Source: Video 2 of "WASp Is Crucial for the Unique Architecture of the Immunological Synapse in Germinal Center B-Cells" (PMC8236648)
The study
The authors isolate germinal center B-cells from the spleens of mice immunized with sheep red blood cells, place them on planar lipid bilayers that mimic an antigen-presenting surface, and test what the actin regulator WASp does where the cell contacts the bilayer (the contact zone).

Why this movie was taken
It compares a wild-type cell (left, WT) with a WASp-knockout cell (right, WKO), live at 37°C. Red (labelled BCR) is Alexa Fluor 546-tagged Fab' fragment of anti-mouse IgM+G antibody, tethered to the bilayer, where it acts as a surrogate antigen binding B-cell receptors; the authors use its signal as a readout of the surface receptors it engages. Imaging is by TIRF, so only fluorescence close to the bilayer is seen. One frame was taken every 2 s, played at 20 frames per s; the printed clock runs from 00:00 to 07:12 (min:s). The scale bar length is not stated for the movie; it is 3 µm in the related figure.

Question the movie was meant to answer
How does the antigen/receptor signal in the contact zone behave over time, in amount and distribution, and does it differ between cells with and without WASp?

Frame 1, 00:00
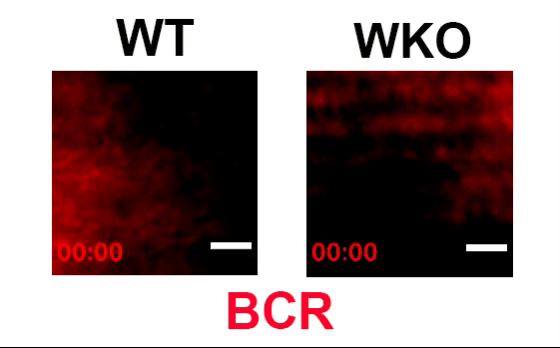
The system is a pair of germinal center B-cells, one wild type and one lacking WASp, meeting a fluid bilayer that stands in for an antigen-presenting cell. The tethered Fab' can diffuse sideways, so when B-cell receptors bind and hold it, it builds up beneath the cell. The signal therefore reports antigen gathered by engaged receptors, on top of whatever free Fab' lies in the bilayer. In naive B-cells, receptors form microclusters as the cell spreads, and then actin flow and contraction move them into a central cluster. Germinal center B-cells in other studies make more punctate, dynamic contacts, hold clusters toward the periphery and pull strongly on antigen. WASp activates Arp2/3 to build branched actin, so its loss could alter how receptors are gathered, moved or kept apart.

At 00:00 neither cell shows a recognizable contact zone. The Fab' is dim and diffuse, extending past the edge of both fields without a cell-sized outline or discrete bright clusters. This is most likely unbound Fab' in the bilayer before much receptor engagement. Its patchiness, banded in the WKO field, probably reflects uneven illumination or bilayer coating under stretched contrast, so I would not read it as a genotype difference.

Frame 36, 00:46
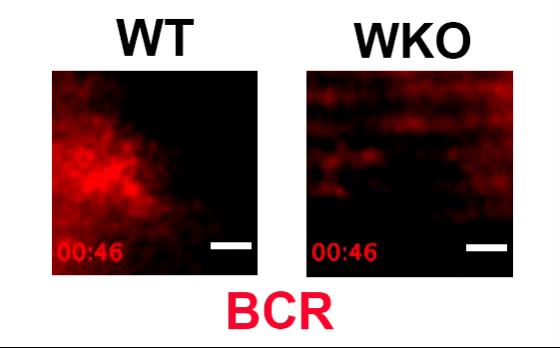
The wild-type cell has made contact and its receptors are capturing Fab'. Two small foci appear by 00:16, and by 00:30 they have grown and partly joined into a bright patch. By 00:46 the patch is broader with a ragged, streaky margin and no longer confined to the first foci. This outward growth from a point suggests the cell touched down at one or two small protrusions and then spread, bringing new receptors to antigen at its edge. Spreading of this kind is usually driven by branched actin, though this movie does not image actin. Surrounding Fab' dims slightly, possibly through local depletion, but bleaching could do the same.

The WKO cell has landed too, yet its receptors hold far less visible antigen. The companion interference-reflection and actin movies, which appear to show these same two cells, put its first contact at about 00:20–00:24, only some 5–10 s after the wild type's. By 00:46 it covers about 25 µm² against about 40 µm² (if the scale bar is 3 µm). Beneath it, a few weak patches emerge from about 00:30 in a previously dark part of the field, so these are probably its first receptor engagement. The weak signal is therefore not simply a late landing, although the free Fab' signal also starts much dimmer there than under the wild-type cell.

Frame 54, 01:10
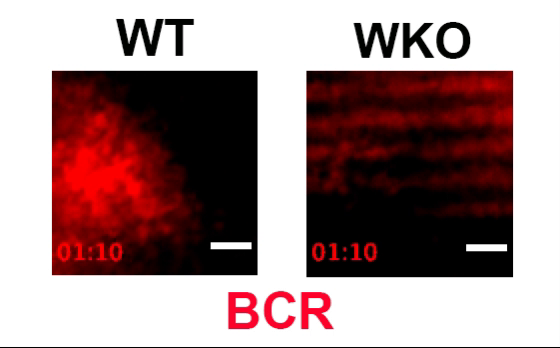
The wild-type cell is still spreading and loading antigen onto its receptors. Its contact edge advances steadily by somewhat less than a scale-bar length, while the Fab' in the middle brightens and separate foci fill in to form a continuous, irregular core. Fresh membrane at the margin probably keeps meeting antigen, as engaged receptors deeper in hold and concentrate it. Capture in place could build this core, as could clusters drifting inward on actin flow. A small focus near the upper margin brightens but hardly moves, so strong inward transport is not evident yet. Faint puncta remain outside the core, so receptors are not all gathered centrally.

The WKO cell is spreading as well, but its captured antigen hardly shows. The companion interference-reflection movie has its contact roughly doubling, from about 25 to 55 µm², with ragged lobes and a pale center where the membrane stands off the bilayer, while the wild-type contact reaches about 85 µm². The Fab' beneath the WKO cell rises on the whole, although the first patches look softer at 01:10. That softening probably comes from a focus change after about 01:00, which also blurs the companion image and sharpens the parallel bands, most likely an interference pattern in the TIRF illumination. So this cell has membrane on the antigen but is gathering little of it.

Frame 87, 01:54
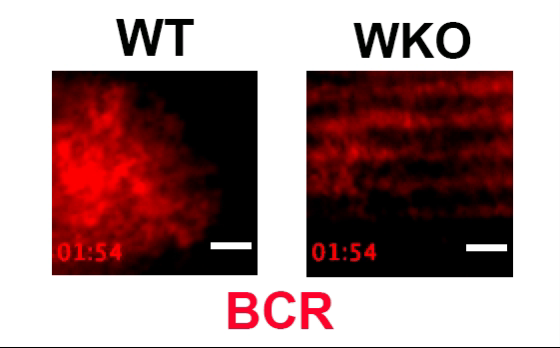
The wild-type cell keeps spreading, but its receptors are not drawing the captured Fab' into a tighter center. The contact edge advances by roughly another half to three-quarters of a scale bar, mostly before about 01:40, and becomes a sharper, lobed front; its area approaches 120–125 µm². Faint puncta just ahead of the edge at 01:10 are soon taken into the contact, as if small protrusions touch antigen first and the membrane fills in behind them. Meanwhile the core loses some of its solid look and breaks into brighter islands. A bright focus beside it stays in place apart from a small outward shift that stage drift could account for, which argues against strong inward flow and favors capture in place.

The WKO cell is now clearly engaging antigen. Grainy Fab' beneath one side of it strengthens and partly fills the gaps between the fixed bands, and the signal within its contact more than doubles while Fab' outside does not rise. The companion interference-reflection movie shows the same cell spread to about 80 µm². Its center remains paler than its rim and poor in actin, so the middle of the contact is probably held off the bilayer. Receptors are thus gathering antigen, but with no clear Fab' outline and no dense core.

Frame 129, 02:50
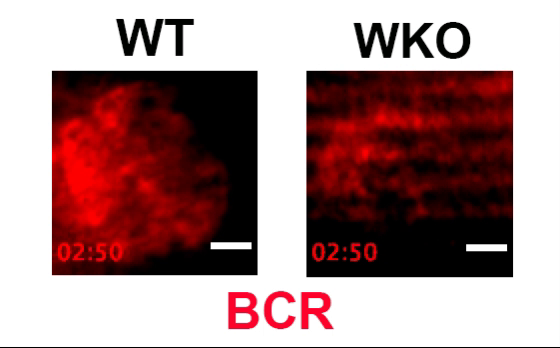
The wild-type cell has finished spreading, and its antigen load peaks while its distribution flattens. The notches between its lobes fill in to leave a rounder, smoother margin. The small further shift of the edge is mostly stage drift, because the companion interference-reflection movie shows the contact already near its full size, about 125 µm², at the start of this interval. Behind the edge, the Fab' core dims on the side facing it and becomes a narrower, elongated band by 02:40–02:50, with dimmer, mesh-like signal around it. This is not consolidation: signal in the geometric middle falls while signal near the margin rises slightly, and the band lies to one side of the contact's center. That side also had brighter free Fab' before landing, so uneven illumination may exaggerate the asymmetry. Bleaching, internalization or local receptor redistribution could dim the interior. The neighboring focus stays in place but fades.

The WKO cell reaches nearly its full contact too, about 88 µm², roughly 50 s after the wild type. Grainy Fab' strengthens by about half and crosses the fixed bands, most clearly after 02:30, with small patches emerging near its lower border. Capture still lags behind its spreading: the membrane is down, but antigen remains weak and scattered.

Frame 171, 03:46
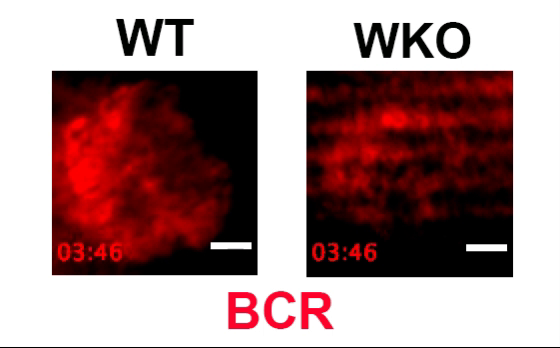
The wild-type cell has stopped expanding and is rearranging the antigen it holds rather than adding more; its total signal slips by about 5%. Its contact edge turns slightly more scalloped, suggesting that protrusion and retraction are near balance. Behind it, the elongated Fab' core resolves into several clumps, including a small loop, and the patch near the upper margin brightens into a second concentration. Antigen also strengthens along the lower margin, while the interior between these sites and the small focus there dim. Receptors are therefore holding antigen at several sites toward the margin, not gathering it into one center. In the companion actin movie, actin meanwhile becomes concentrated in the middle of this contact, largely to the side of the antigen band, so the two do not centralize together. Local actin remodeling could drive the antigen pattern, though diffusion and capture could also contribute.

The WKO cell's receptors now build a distinct cluster. One focus brightens and compacts, mostly after 03:18, and it stays put on the bilayer, since its small apparent drift matches the drift of the whole sample. Because the illumination bands stay fixed, this growth supports real antigen capture. Elsewhere the signal stays grainy and weak, with faint patches at the lower border, so WASp loss does not abolish clustering here.

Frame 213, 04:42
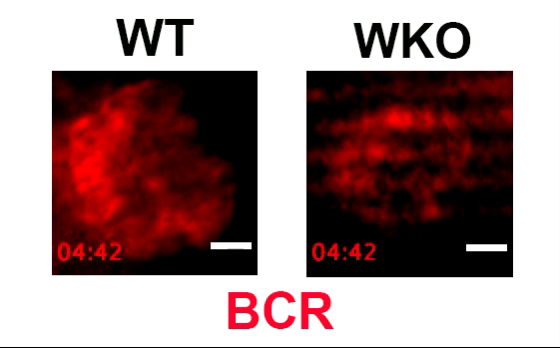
The WKO cell's contact, settled in size at about 90 µm², now becomes recognizable in the Fab' signal itself, with captured antigen distributed among scattered patches. Fab' outside it fades, so a rounded outline appears, clearest after about 04:14. Part of that fading is a dip in brightness across the whole field from about 04:14 to 04:50, which also dims the cell; retention by engaged receptors, as unbound Fab' bleaches or is depleted, would explain the rest. The first cluster stays bright and fixed on the bilayer, a second focus sharpens below it, and a patch at the lower border strengthens despite the dip. Between them lies a dim gap. In the companion movies this region is paler by interference reflection and poor in actin, so the membrane there probably stands farther from the antigen. No movement toward a common center is evident.

The wild-type cell keeps its size, and the slight shift of its edge is sample drift. Its core remains an elongated band and the small loop opens, while the patch near the upper margin persists as a second concentration. Antigen along the lower margin gains a little share as the interior focus fades. Receptor clusters are probably still being remodeled locally, with some bleaching.

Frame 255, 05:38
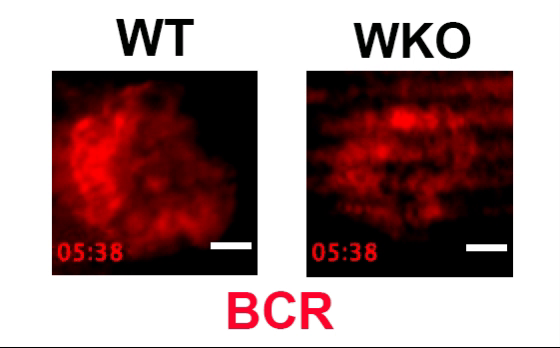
Both cells now hold their contact size, and the WKO cell adds antigen to parts of its contact that had shown little. Below the patch at its lower border, faint Fab' signal appears over about a third of a scale bar, mostly by 05:20, and a thin curved rim marks its side margin from about 04:52. These do not mark new spreading: the companion interference-reflection movie shows the membrane already down there, with contact area unchanged at about 90 µm². Receptors in the outer part of the contact are therefore catching up with membrane that landed earlier. Recovery from the field-wide dip around 04:42 adds to the brightening, but antigen under the cell ends about 12% above its level before that dip while Fab' outside stays lower. The two main receptor clusters stay bright and fixed on the bilayer. The gap between them and the lower patch narrows only in part, so captured antigen remains scattered rather than centralizing. Such late capture without WASp could rely on N-WASP or other actin regulators, which are not imaged.

The wild-type cell's receptors keep most antigen in the same off-center band, whose internal clumps shift and blend while its lower end and the upper lobe dim. That dimming could reflect local membrane lifting, receptor loss or bleaching. Neither cell shows net inward transport.

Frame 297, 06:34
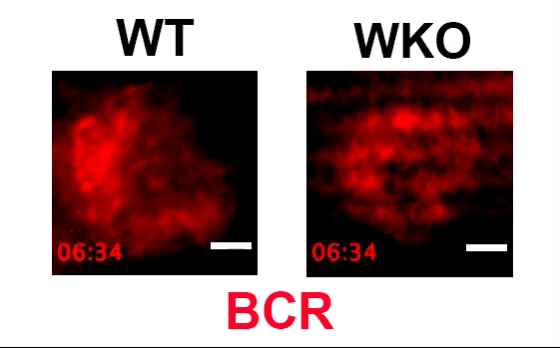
The WKO cell's receptors keep accumulating antigen across a contact that is no longer growing. The curved rim on its side strengthens and its rounded outline is complete by 06:24–06:34. The first cluster stays bright and fixed. Fab' on the opposite flank from the rim gains brightness, mostly after 06:06, the lower tip brightens most, and the dim gap fills in slightly from the rim side, leaving a small hole that is still only about half as bright as the membrane beside it. Fab' outside the cell rises by a similar fraction to the cell's overall gain of about 15%, so part of this is a field-wide brightening. The gains at the tip and gap outpace it, which supports continued local engagement, although membrane settling closer to the bilayer could also brighten Fab' in TIRF. Antigen remains spread in patches, several near the periphery.

The wild-type cell holds its outer edge and slowly loses signal. Its off-center band blends and dims at its lower end, and the small focus in the dimmer interior weakens, while antigen along the lower margin persists. Slow local receptor remodeling, internalization or bleaching could explain this; the cluster is still not moving toward the center.

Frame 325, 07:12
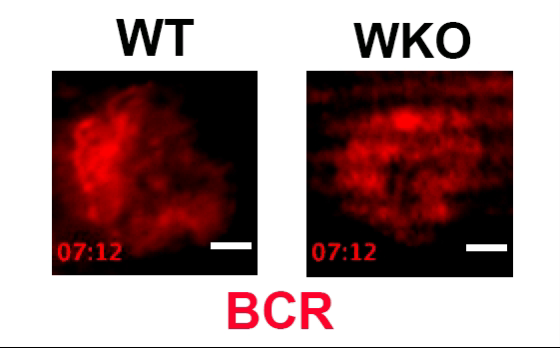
Both cells have settled into a near-steady contact in which engaged receptors hold antigen in place, with only slow local remodeling. The wild-type cell keeps its footprint. At about 06:44 its whole field, cell and surroundings alike, dims by roughly a tenth within seconds, without a matching jump in the companion interference-reflection or actin movies of what appears to be the same cell. This is therefore most likely an imaging change, and it also makes the thin upper flank look more ragged. Within that, the pattern holds: the off-center band keeps its share of the antigen, its lower end stays dim, and the lower margin and small interior focus persist.

The WKO cell's outline, first cluster and small hole barely change, and antigen remains patchy.

Over the movie, both cells gather antigen without forming a central cluster. They land within about 10 s of each other, yet the wild-type cell reaches half of its peak antigen signal by about 00:54 and its peak near 02:34, while the WKO cell reaches half only by about 02:14 and keeps gaining until about 06:30. Its contact is also smaller, about 90 against 125 µm². Slower, weaker capture after similar landing is compatible with WASp promoting spreading and receptor gathering; in naive splenic B-cells WASp loss likewise lowers receptor accumulation [PMC3818172]. One cell each, uneven illumination and unknown display scaling prevent a firm comparison.

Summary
Germinal center B-cells bind laterally mobile Fab' through their receptors, so captured antigen accumulates beneath each cell as it spreads, a process probably powered by branched actin. At 00:00 neither cell has a recognizable contact. The wild-type cell touches down at about 00:14: small foci at 00:16 merge into a patch by 00:46 and a bright core by 01:10. Its contact is near full size by about 02:00, roughly 125 µm² if the scale bar is 3 µm, and its antigen signal peaks near 02:34. Its receptors then break the core into an off-center band, clumps and peripheral patches, while the interior dims. The WASp-knockout cell lands only some 5–10 s later, as companion interference-reflection and actin movies of what appear to be the same cells show. It shows weak patches from 00:30, engages clearly by 01:54, and nearly completes a smaller contact, about 90 µm², by 02:50. It forms a distinct, fixed cluster by 03:46, becomes outlined by Fab' by 04:42, and keeps filling its existing contact with antigen until about 06:30, around a persistent dim gap. Neither cell draws its antigen into one central cluster.

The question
Largely answered for these two cells. In both, antigen signal rises and then levels off or slowly falls, staying patchy and uncentralized. The wild-type cell gains signal fast, reaching half of its peak by about 00:54, then redistributes it into an off-center band plus peripheral antigen and loses about a quarter by 07:12, partly through bleaching and a sudden field-wide dimming at 06:44. The WASp-knockout cell reaches half only by about 02:14 and its peak near 06:30, with a scattered pattern in a smaller contact. Landing time does not explain the difference. This fits WASp promoting, but not being essential for, spreading and receptor gathering; naive splenic B-cells lacking WASp also accumulate less receptor [PMC3818172]. One cell per genotype, uneven free Fab' or illumination, saturation in the wild-type core and unknown display scaling prevent a firm comparison of amount.

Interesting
First, the wild-type cell's early dense core opens up (01:10 versus 03:46) instead of tightening, while in the companion movie actin concentrates in the middle of the contact. Germinal center B-cells may keep receptor clusters apart by local actin remodeling. I am fairly sure of the pattern, not the cause, and brighter free Fab' on the band's side may exaggerate it; tracking single clusters with labeled actin, with and without Arp2/3 inhibition, would test it.

Second, the WASp-knockout cell spreads well before it fills with antigen: its contact is nearly full-sized by 02:50, yet signal keeps rising for more than three minutes, and its brightest cluster stays fixed on the bilayer from 03:46 to 07:12. Receptor gathering, more than membrane spreading, may be what WASp speeds up. Confidence is moderate, because fixed illumination bands and brightness fluctuations overlap the signal; azimuthally averaged TIRF on many cells, with photobleaching recovery of the cluster, would help.

Third, the knockout contact keeps a dim gap (04:42–07:12). The companion movies show that region paler by interference reflection and poor in actin, so the membrane there probably stands off the bilayer. Confidence is moderate for the lifting and low for its cause; a membrane dye, myosin inhibition and an antigen-internalization assay would separate contraction from failure to settle.

